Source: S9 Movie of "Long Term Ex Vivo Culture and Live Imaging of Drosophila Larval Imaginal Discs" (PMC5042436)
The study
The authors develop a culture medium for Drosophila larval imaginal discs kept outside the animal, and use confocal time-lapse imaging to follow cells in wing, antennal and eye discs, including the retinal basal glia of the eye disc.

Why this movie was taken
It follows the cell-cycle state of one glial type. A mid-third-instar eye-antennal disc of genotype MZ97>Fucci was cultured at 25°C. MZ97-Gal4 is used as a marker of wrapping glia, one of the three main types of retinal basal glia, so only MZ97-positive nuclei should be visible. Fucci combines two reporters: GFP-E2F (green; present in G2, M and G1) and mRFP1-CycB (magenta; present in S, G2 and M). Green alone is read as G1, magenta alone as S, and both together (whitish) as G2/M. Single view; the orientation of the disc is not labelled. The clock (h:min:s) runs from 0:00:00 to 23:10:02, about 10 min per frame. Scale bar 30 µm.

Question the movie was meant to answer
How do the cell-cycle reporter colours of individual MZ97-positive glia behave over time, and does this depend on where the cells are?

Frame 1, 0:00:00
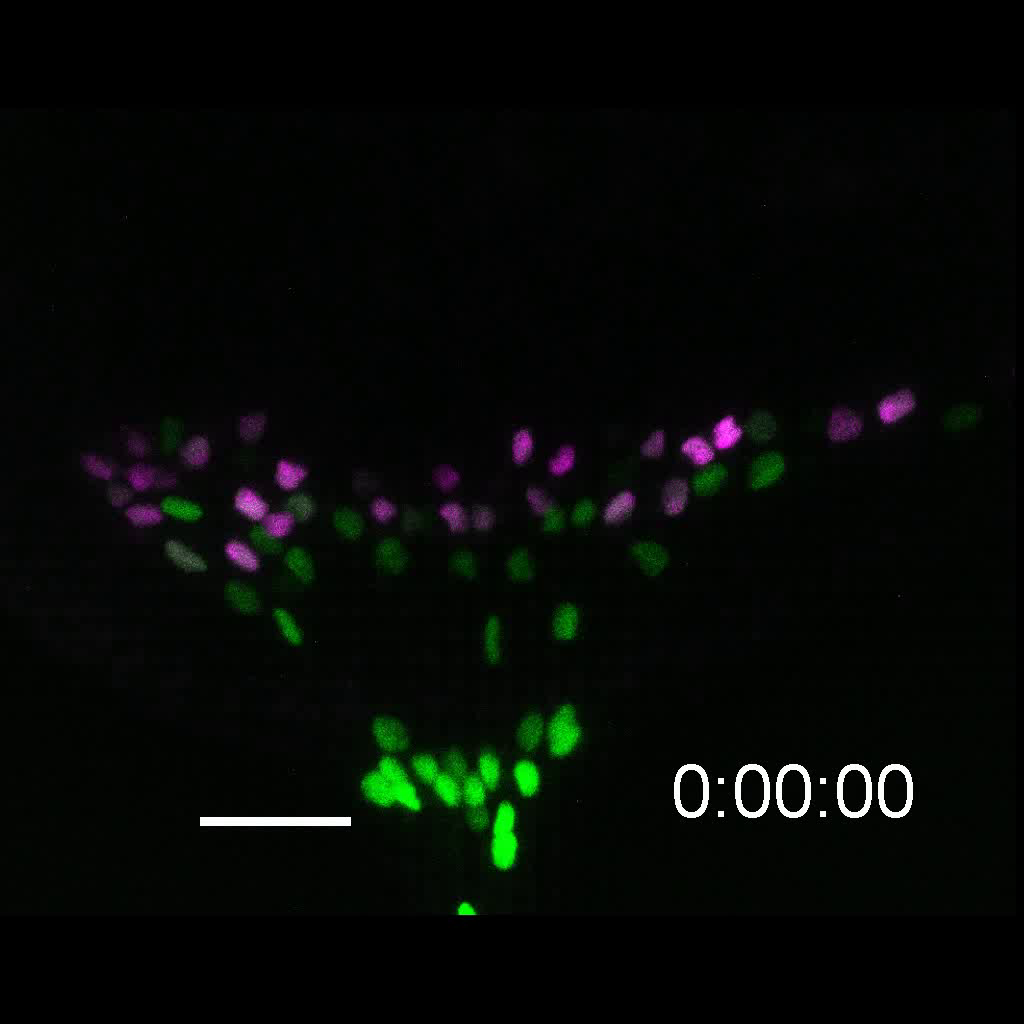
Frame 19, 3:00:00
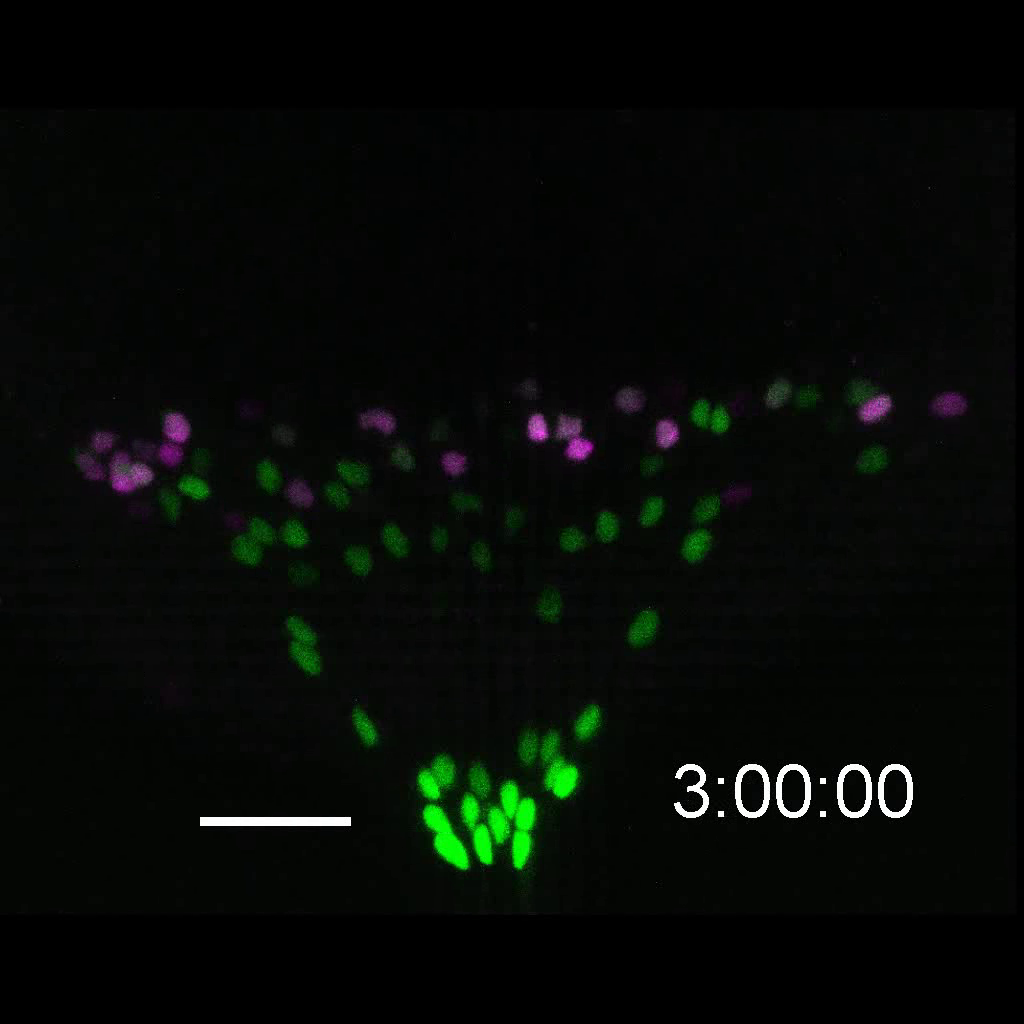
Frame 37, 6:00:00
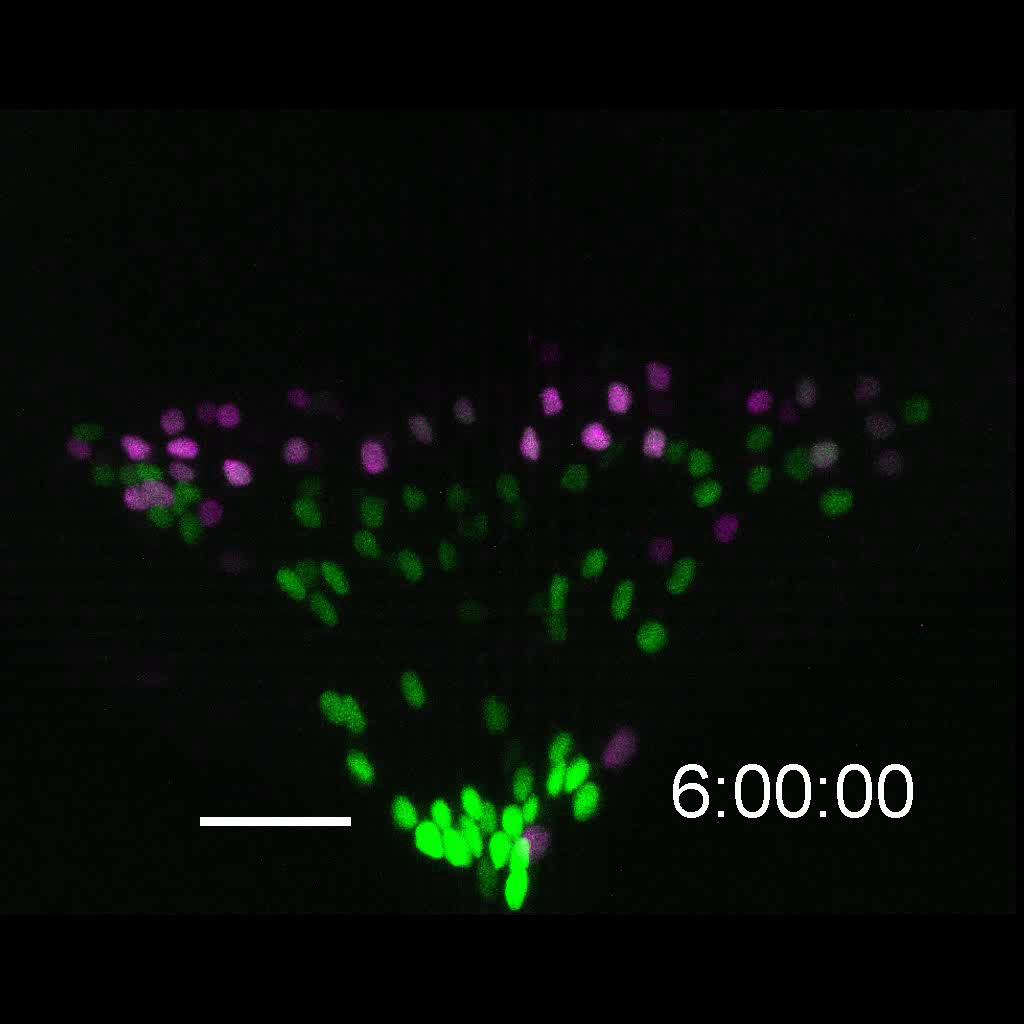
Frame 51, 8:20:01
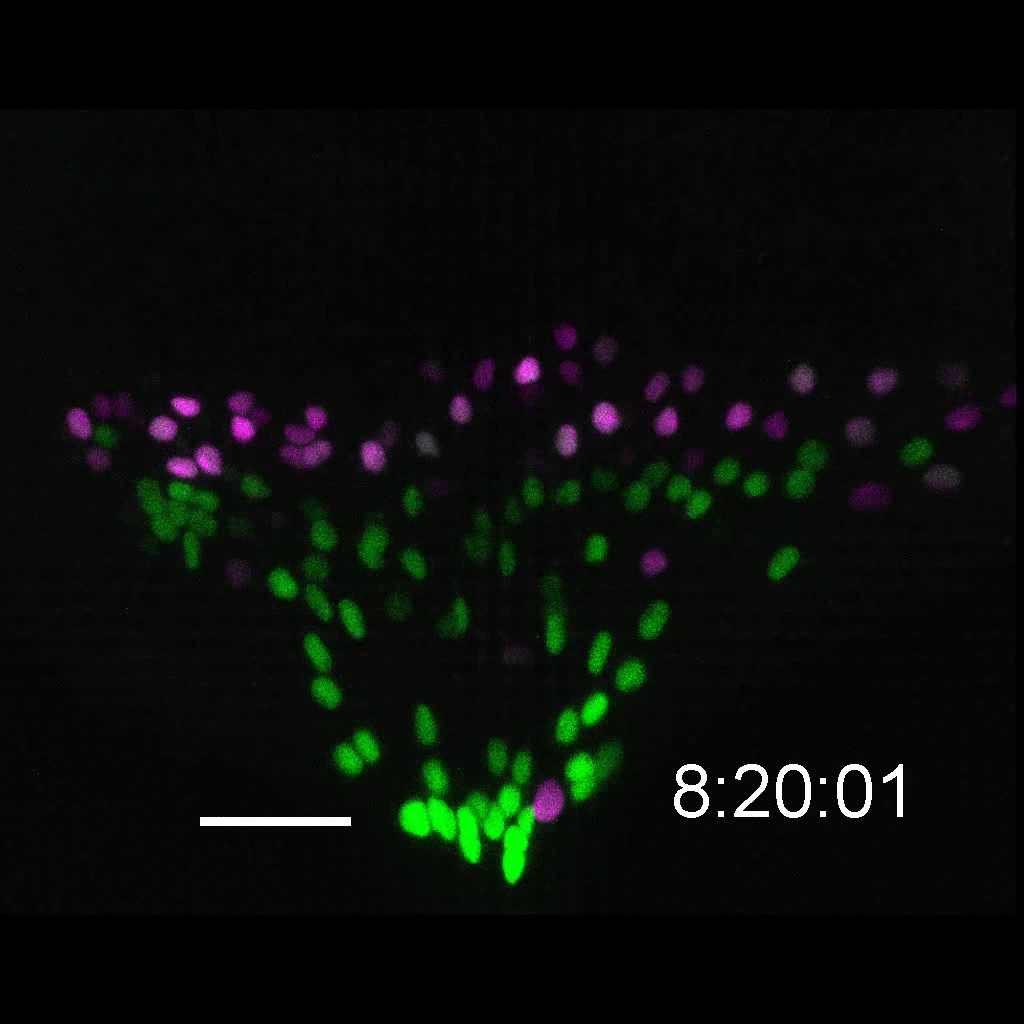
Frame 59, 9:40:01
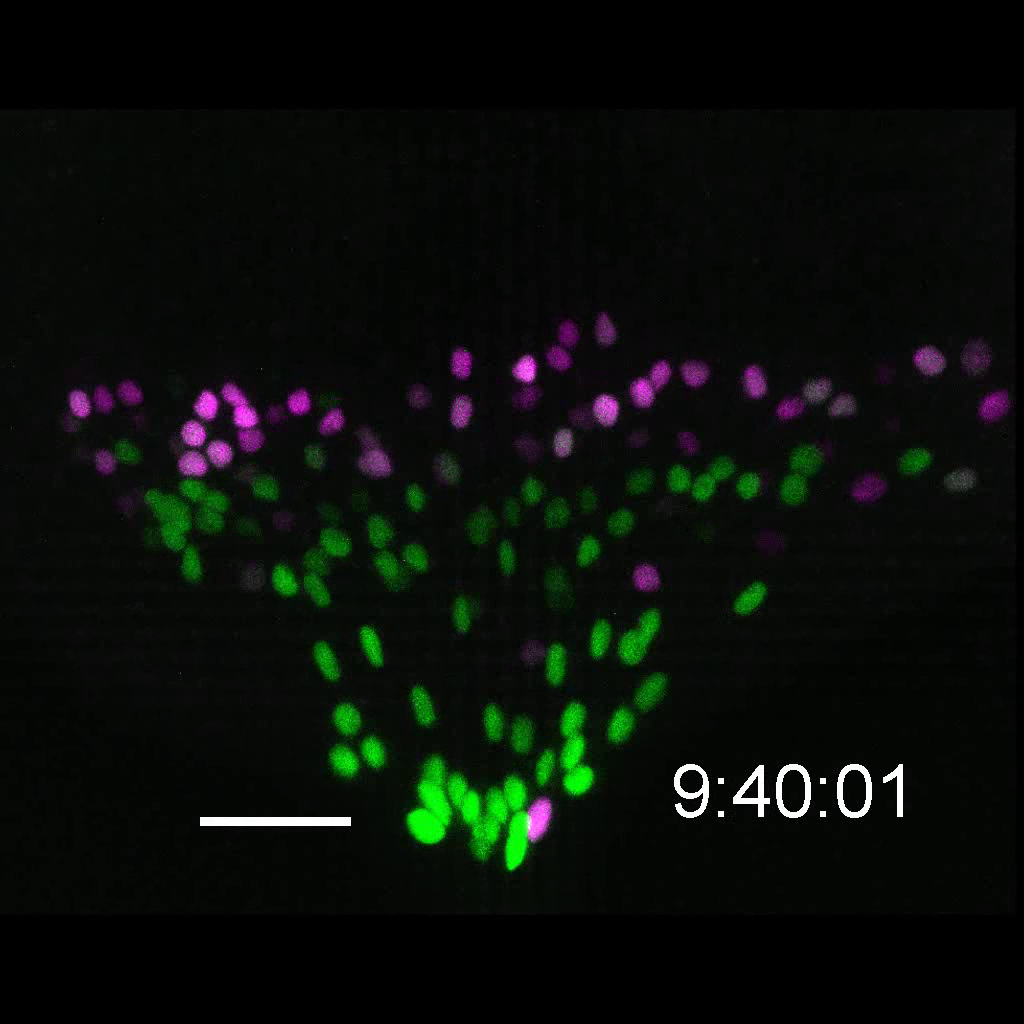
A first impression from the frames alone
Glia leave the CycB-positive state as single nuclei, without visible mitosis. Frames: about forty double-positive or CycB-positive nuclei (tally from the notes) become E2F-only over about 20-60 min. They often do so in place, and each stays one compact nucleus with no diffuse-signal stage and no sister. Known: APC/C destroys CycB-type reporters, and Fzr/Cdh1 can activate APC/C without mitosis during a switch to endocycling. Inference: wrapping glia may exit from G2, or run one endocycle-like round, and so keep more than 2C DNA as they differentiate. Alternative: a mitosis completed within one 10-min interval, with the sister leaving the focal plane; this is unlikely to recur so often.

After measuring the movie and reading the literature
Wrapping glia skip division and become green
In a cultured fly eye disc, 32 of 33 glia that could be followed clearly lost the marker that builds up before division over about half an hour while staying one full-sized nucleus, so they seem to leave the cycle without dividing, which the paper itself already reports as endoreplication.

The first reader saw glia near the front of the eye disc lose the CycB reporter as single nuclei, without dividing. That is correct, and it is what the authors made the movie to show. What cannot be tested here is DNA content or the cause.

I segmented and tracked the nuclei and viewed all 42 automatic changes from CycB-positive to E2F-only. Nine were overlaps, switches or unclear. In 32 of the other 33, from the front part and both sides, the nucleus keeps its size while red falls to about 15% over roughly 30 minutes and green stays level or rises slightly. The exception is a crowded cell that I cannot read. Five of the 33 had a new track nearby; on a second look three are plainly single, one meets a nucleus arriving after the change, and one is that crowded cell.

The measurement can see division. In the authors' Fucci movie of the dividing antennal disc, at the same interval, nuclei typically shrink to about 65% and an extra nucleus appears, although that control set is uncurated and noisy; strips show a diffuse stage then two small green nuclei. Glial divisions in S6 look the same. A missed mitosis, a lost sister or bleaching would not leave size and green unchanged cell after cell. My attempts to count splits in S7 and S8 failed, so S8's lack of division rests on the paper.

All 33 cells are double-positive just before exit, well above any red leakage. The S9 and Fig 6E legends instead word the step as S to G1 without 'magenta plus green'; the movie fits a G2-like exit, as the Fig 5D legend says for repo>Fucci.

Whether these cells replicated DNA while watched is mostly unseen: only 1 of 18 with early tracking began near magenta-only. No return to magenta was convincing, in line with the paper's single round, but follow-up is short. One round of replication followed by a skipped mitosis is the simplest reading; control by APC/C-Fzr and 4C nuclei are inference, and a culture-induced G2 exit is not ruled out.

The finding is in the source paper: abstract, S9 title, Results and Fig 6E. The same reporters mark endocycle entry in the prothoracic gland. This check adds a count, a time course, a positive control and a small correction, for one disc. Interest is low.

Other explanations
1. Fast mitosis missed between frames: divisions are caught at 10 min in S3 and S6, and the paper's Fig 3E shows one over two such frames. Area and integrated green should roughly halve; area does so in 1 of 33, an unreadable crowded case. About 4%.
2. Sister leaves the imaged depth: Methods give Z-stacks of 30-60 slices; overlapping nuclei blend, suggesting projections (inference). The remaining nucleus should still be small. About 2%.
3. Overlap or identity switch: explains most of the 9 rejected events and possibly id 348; cannot explain isolated cells such as ids 10, 14, 562, 873, 946. Under 2% for the whole set.
4. Bleaching or falling Gal4 drive: changes are cell by cell and at different times, magenta neighbours stay bright, and green under the same Gal4 does not fall. About 2%.
5. Culture-induced or damage-induced G2-to-G1 collapse: skipping mitosis would be true but not normal development. Not excluded; exits from frame 9 (about 1.5 h) argue against late decline only. About 10-15%, overlapping with the best explanation.

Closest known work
Nearest: PMC5042436 (source; passages and Figs 3, 5, 6 opened): same finding, same movie. Left as new: a count, time course, size measurement and a small correction of the pre-exit colour.
PMC7595039 (passages opened): calls wrapping glia post-mitotic; repo>Fucci in fixed discs shows surface glia divide; no wrapping-glia endoreplication in the passages returned.
PMC6508744 (passages opened): same Fly-FUCCI in prothoracic gland cells entering endocycles, ending CycB-negative/E2F-positive; other tissue, fixed.
PMC12867482 (passages opened): states by citation that peripheral wrapping glia block mitosis and endoreplicate; not the eye disc.
PMC5818001 (abstract only): subperineurial glia use endocycle and endomitosis.
PMC6130973 (abstract only): Fizzy-related sets mitosis versus endocycle in hindgut.

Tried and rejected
Nine of 42 automated exits dropped on viewing: ids 428, 826, 438, 673, 1045 (twice), 234, 443, 662. All 8 green-to-magenta candidates rejected as overlaps, switches or unclear. Split detector for S7/S8/S9 abandoned: most of the S7 candidates shown were not divisions, and it ran out of memory on S8, so it never ran on S9. A by-eye S8 check was not scorable. The bright magenta stalk nucleus was left out because of saturation and overlap. Searches found no other paper reporting endoreplication in eye-disc wrapping glia; coverage is open-access titles and abstracts only.

